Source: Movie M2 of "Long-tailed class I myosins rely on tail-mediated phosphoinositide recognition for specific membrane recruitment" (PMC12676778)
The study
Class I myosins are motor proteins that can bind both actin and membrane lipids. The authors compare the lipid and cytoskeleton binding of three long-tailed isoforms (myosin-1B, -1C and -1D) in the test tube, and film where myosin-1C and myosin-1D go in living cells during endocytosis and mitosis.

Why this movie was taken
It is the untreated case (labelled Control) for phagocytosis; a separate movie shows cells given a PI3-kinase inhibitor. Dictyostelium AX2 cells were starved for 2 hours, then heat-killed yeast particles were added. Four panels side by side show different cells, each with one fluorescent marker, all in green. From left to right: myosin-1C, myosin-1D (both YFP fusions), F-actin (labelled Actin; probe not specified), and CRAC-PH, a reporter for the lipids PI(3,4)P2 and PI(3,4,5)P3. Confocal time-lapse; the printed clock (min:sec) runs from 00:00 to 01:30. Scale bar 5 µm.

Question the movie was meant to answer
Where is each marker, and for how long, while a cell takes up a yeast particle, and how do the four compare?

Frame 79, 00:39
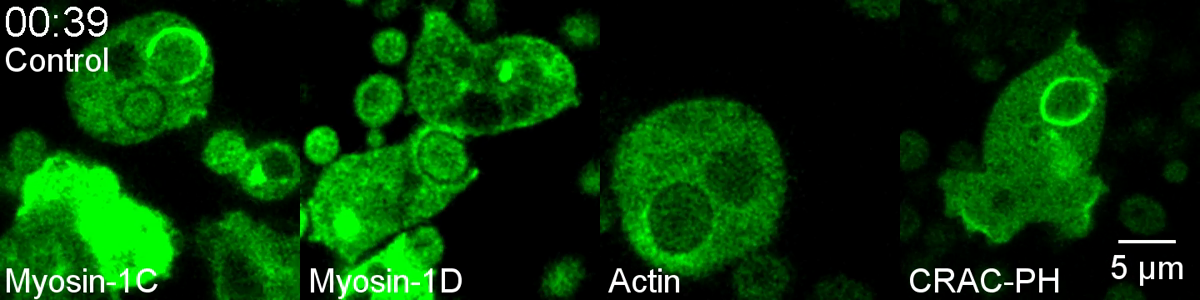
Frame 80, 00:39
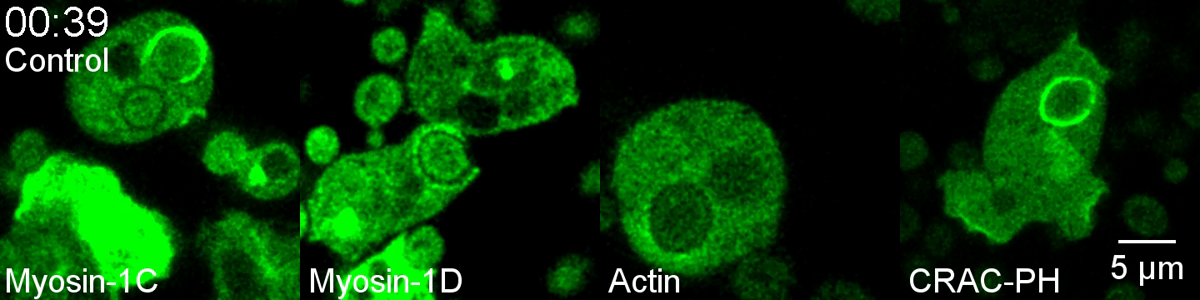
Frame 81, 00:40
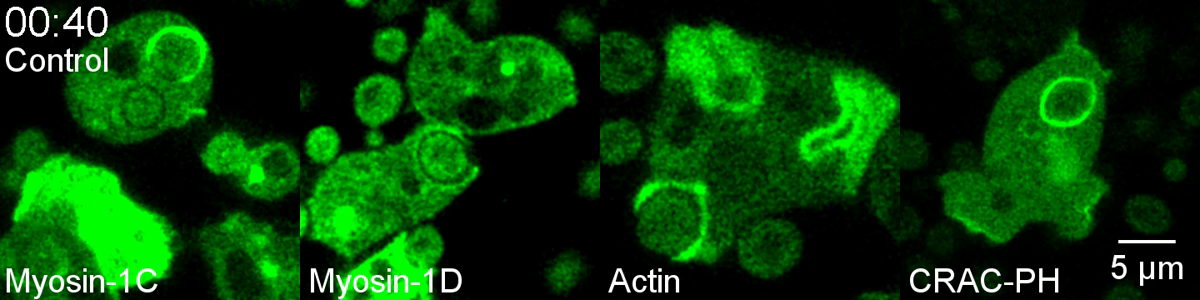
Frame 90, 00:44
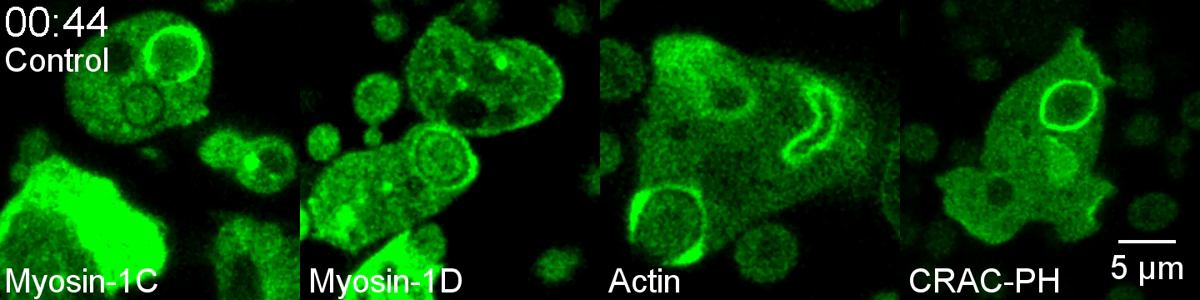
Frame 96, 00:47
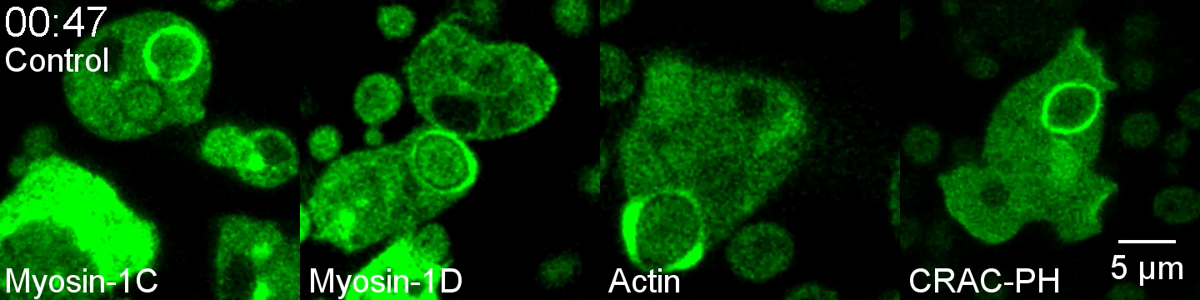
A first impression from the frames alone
Myosin-1C spreads around a phagosome after apparent closure instead of simply leaving it. In the frames, the coat is an outer arc at 00:39, a nearly complete ring at 00:44, thinner on part of its outer side at 00:52, thick again by 01:01 and fullest near 01:07. Cup coats are generally expected to disassemble after sealing, as F-actin and myosin-1D do in their own cells here within about 20 s. Inference: myosin-1C may have a second binding phase on the internal vacuole, perhaps to lipids or to a short-lived actin coat that moves the vacuole inward. A phagosome turning or shifting in the plane could give the same sequence.

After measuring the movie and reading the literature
Myosin-1C ring appears around a swallowed yeast
In one swallowed yeast particle in one amoeba, the motor protein myosin-1C left the bottom of the feeding cup and, after the cup appeared to close, came to surround the whole particle in the imaged slice for about 15-20 seconds, but a tilting or sinking particle could produce the same picture.

A Dictyostelium cell eating yeast lines its cup with myosin-1C. The authors say this motor leaves the vesicle shortly after closure. In the one phagosome of this movie that can be followed through closure, the slice shows something else.

Decisive tests (3D imaging, a membrane and actin marker, a sealing dye, bleaching) cannot be run here, and the best available substitute went against new binding. I fitted a rigid, unchanged coat to the frames before the refill and then allowed it to tilt and shift in depth. In 290 of 399 fits it also gave the late full ring, its gain in signal and its radii. My earlier claim that the gain exceeds what tilt allows is withdrawn.

What is seen is clear. The base of the cup empties to cytosol level by frames 49-65 while the outer arc stays bright. The last visible seam closes at about 28-30 s. The bare gap of 130-146 degrees then shrinks from both sides, reopens briefly from 24 to 56 degrees, and disappears at 59 s. A full ring lasts until about 76 s, then breaks into patches. Much of the ring is saturated.

Two readings remain nearly level. True recoating, at about 45%, is favoured by the brief local re-opening and thinning, the lack of a large in-plane turn, and the steady size of the neighbouring phagosome. Tilt with a depth shift, at about 43%, is favoured by the model, the shrinking ring radius, the later exit of the yeast from the slice, and yeast texture changing faster than in the neighbour.

It does not repeat. The neighbouring phagosome stays bare (0 of 1), and 0 of 3 other movies show it, though these are short or drug-treated. The actin and myosin-1D panels are loops of 40 and 31 s, with one event each, so the reader's contrast with them is weak.

The paper does not mention the ring. Figure 5b shows this cell but jumps from about 33 to about 80 s. Figures 5 and 6 and the supplement text were read; the picture of Figure S4 could not be opened.

Nearest known work shows actin around newly ingested yeast, and myosin-IB returning to closed phagosomes later, in the same organism. If real, what is new is the isoform and its timing. Cause and function are untested, and nothing beyond this single phagosome is claimed.

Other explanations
1. Tilt and z-shift of an unchanged, cap-shaped coat (about 43%). FOR: a check as above, including evenly coated caps (gain up to x2.84); accepted sets need tilt of 20 deg or more plus a z-shift, often 40-90 deg; mean radius 28->25 px and inner edge 25->18 px; faster texture change; yeast gone from the slice after about 76 s. AGAINST: z-shift alone does not close the gap; local re-opening and thinning; no tilt directly measured. The earlier, narrower simulations gave at most x1.7 and x2.25; a check supersedes them. 
2. Cup still sealing out of plane (about 7%). FOR: closure judged in one slice. AGAINST: refill is at the base, away from the seam. 
3. Display gain or overexpression (about 5%). FOR: saturated display, YFP fusion. AGAINST: cytosol falls while the ring rises and the neighbour stays bare. 
4. Spliced or repeated frames: rejected for this panel.

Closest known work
Nearest: PMC2796722 (opened), Dictyostelium. A newly ingested yeast phagosome is surrounded by actin as it moves in, gone by 37 s; GFP-MyoB is transiently recruited where an internal phagosome touches the cortex, followed by actin rocketing; the whole phagosome membrane brightens with MyoB just before premature exocytosis. Same: class I myosin and actin on closed yeast phagosomes. Left as new, if real: myosin-1C instead of MyoB, tens of seconds after apparent sealing, after first leaving the base. 
PMC3022777 (opened): yeast cups; actin disassembles and coronin disperses at closure; lists other myosins at cups; no recoat in the passages read. 
PMC8585483 (opened): macrophages sometimes form an F-actin shell around internalized targets; mammalian, and actin not myosin-1C. 
PMC7614961, PMC6425032, PMC3991602: search openings only, not opened. 
Nine searches of open PMC found no myosin-1C post-closure recoat; pay-walled work was not covered.

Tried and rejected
My earlier argument that the ring gains more signal than a tilt can give: withdrawn, a check contradicts it. Ring thickening as proof of growth: rejected, an oblique slice thickens it up to x2.25. Texture correlation as a rotation test: too weak to exclude slow tilt, and partly against me (match to frame 69 falls to 0.39-0.41 versus 0.60-0.65 for the neighbour, with best rotations at the search limit). First ring tracker drifted, replaced in a check. The actin/myosin-1D comparison (hand-set centres) has one event each: actin did not refill its inner side (0.8-1.1x), myosin-1D rose and fell; neither is long enough to show a late phase is absent.

